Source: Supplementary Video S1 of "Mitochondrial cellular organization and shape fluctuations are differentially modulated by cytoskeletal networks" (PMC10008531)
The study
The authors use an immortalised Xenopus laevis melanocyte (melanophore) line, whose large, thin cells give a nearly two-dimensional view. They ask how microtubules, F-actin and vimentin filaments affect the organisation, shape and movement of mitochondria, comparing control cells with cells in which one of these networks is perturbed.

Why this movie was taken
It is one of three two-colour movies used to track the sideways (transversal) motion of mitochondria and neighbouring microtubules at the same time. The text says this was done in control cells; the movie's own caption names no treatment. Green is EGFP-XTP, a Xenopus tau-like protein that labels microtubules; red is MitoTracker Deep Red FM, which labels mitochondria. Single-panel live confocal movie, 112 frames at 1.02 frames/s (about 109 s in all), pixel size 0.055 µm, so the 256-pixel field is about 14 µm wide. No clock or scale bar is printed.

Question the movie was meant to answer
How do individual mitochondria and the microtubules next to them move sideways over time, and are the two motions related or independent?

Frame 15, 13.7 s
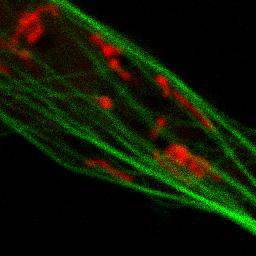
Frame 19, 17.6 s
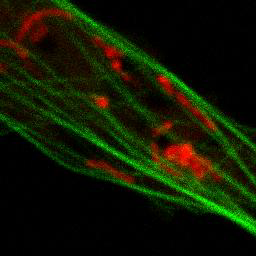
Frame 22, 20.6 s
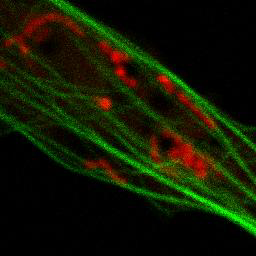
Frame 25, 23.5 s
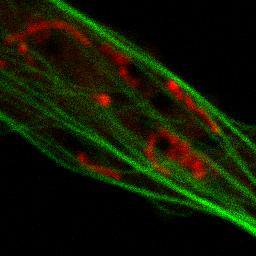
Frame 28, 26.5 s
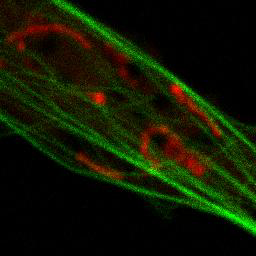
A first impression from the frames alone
Mitochondria lose MitoTracker one after another, often after a brief flare, while diffuse dye builds up in the cytoplasm. Seen: the loop dims from about 14-20 s, the beaded mitochondrion after about 20 s, the cluster in parts, the upper-margin mitochondrion after flares at about 27 and 44 s, the round one at 45-53 s, and the rod after its flare at 47-49 s. Diffuse dye becomes visible by about 20 s, with no matching change in EGFP-XTP. Known: potential-sensitive dyes can unquench as they leave depolarising mitochondria. Inference: each organelle depolarises separately, probably under imaging light, instead of all bleaching together. The order does not follow position along the arm in any obvious way, which argues against a travelling wave. The background does not mention this, and it affects how motion in the later part of the movie should be read.

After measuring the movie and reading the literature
Mitochondria dump their dye one by one
In this film, six tracked mitochondria or groups of mitochondria in a frog pigment cell lost most of their red dye at different moments, four of them after a brief brightening, while dye built up in the cell fluid; the likely but untested cause is that the imaging light made them lose their voltage one at a time.

What cannot be tested comes first. These files hold no second potential reporter, no light-dose series, no unlit control and no z-stack. So the dye loss is seen, but depolarisation and light as its cause are inferred.

The dye loss is real. In S1, a single cell, 6 of 6 tracked objects lose 57-82% of their peak signal, with half-loss from 17.6 s (loop) to 52.9 s (lower rod), at five distinct times. Two of six fall in one clean step of 3-4 s; the others fall in parts or more slowly. Four of six flare first, two strongly; the loop and the round one do not. One apparent mitochondrion is two units that fail separately.

Bleaching cannot be the main cause: cytoplasmic red rises 1.7-fold in a fixed mask and total cell red rises 22% before declining. Defocus does not explain the round object, whose width stays constant as it loses two thirds of its signal.

It repeats in 2 of 5 other movies. In S2, 3 of 3 flare and then fall, but only partly. In S3, 3 of 7 fall near the end, without clear flares, while four hold. S4, S5 and S9 remain unresolved: an automatic detector gave 0.8-2.0% of windows there, against 6.6% in S1, unchecked by eye, and it misses S2's partial falls.

The best explanation is unit-by-unit loss of membrane potential with unquenching and escape of dye (about 75%), probably triggered by light (about 70%). One result does not fit simply: cytoplasmic dye is half risen at 17.6 s, when of the tracked objects only the loop has dimmed, and it leads the summed loss by 4-6 frames. Early leak hidden by unquenching, or dye from outside the field, is possible but untested. Swelling is not clear in S1, so permeability transition is not shown. No wave was seen, but six objects are too few.

The paper does not describe this. It uses S1-S3 to report correlated lateral movement and names photobleaching as a reason for lost tracks. Fig. S7, from this movie, shows the flare and dimming in its kymograph without comment; Fig. S8 uses S2 and S3; Fig. 3 does not plot dye.

The biology is known. PMC8161535 reports brightening and then loss of MitoTracker under light, with the same explanation. What is left is a clear per-organelle example and a caution that some published tracks pass through probable organelle failure. The round mitochondrion moved less afterwards, but that is one object without a control.

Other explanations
1. Bleaching as the main cause (under 5%): it should be shared and lower total red. Total red rises 22% first and neighbours hold. It likely contributes to the late decline.
2. Focus or z-motion (about 5% for the set): constant width of the round object and steady green sharpness count against it, but width was tested cleanly on one object; cluster and loop move and unfold and could be partly focus.
3. Depolarisation or permeability transition not caused by light (about 15%): no unlit control, so cannot be separated.
4. Dye displaced or chemically released by photodamage without loss of potential (about 15%): not excluded without a second reporter. Wholesale rupture is less likely, as rods keep their shape.
5. Flares from contraction or hyperpolarisation: integrated signal rises too (lower 1.78x; S2 about 1.4x), so contraction alone is not enough; part of the lower-rod rise may come from the adjoining hook entering its box.
6. A travelling wave: not seen, but n = 6 gives almost no power.

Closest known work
Nearest: PMC8161535 (opened). MitoTracker Red mitochondria 'rapidly brightened' then lost fluorescence, attributed to release of aggregated dye on depolarisation by phototoxicity, then dye diffusion plus bleaching; background haze; MitoTracker Deep Red phototoxic in cardiomyocytes. Same: sequence and explanation. Left as new: per-organelle timing with Deep Red in one Xenopus melanophore movie, and that published tracks run through it.
PMC4244163 (opened): light plus TMRM gives local, asynchronous potential flickers in myotubes, affected by cyclosporin A. Differs: reversible, non-quenching dye.
PMC6009383 (abstract only): MitoTracker CMXRos plus laser makes mitochondria, even unlit ones, lose potential. Differs: targeted irradiation.
PMC11853634 (passages): MitoTracker phototoxicity alters mitochondrial shape in fibroblasts.
PMC10627182 (passages): another far-red potential dye, FCCP and laser flash, heart cells.
PMC9146742 (not opened, abstract): model of TMRM photon stress.

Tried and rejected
Rejected as main cause: uniform bleaching, defocus of the round object, channel bleed, saturation, repeated frames, drift. A mask artefact in the cytoplasmic curve was tested with a fixed mask and rejected. Not found: frame-by-frame match of cytoplasmic gain to mitochondrial loss, position order, clear swelling in S1. A first run of the drop detector failed with a code error; the rerun recovers S1 and the S3 hook but not S2, so it misses partial falls and cannot prove absence elsewhere. Seven searches found no per-organelle description with MitoTracker Deep Red; the index is partial.

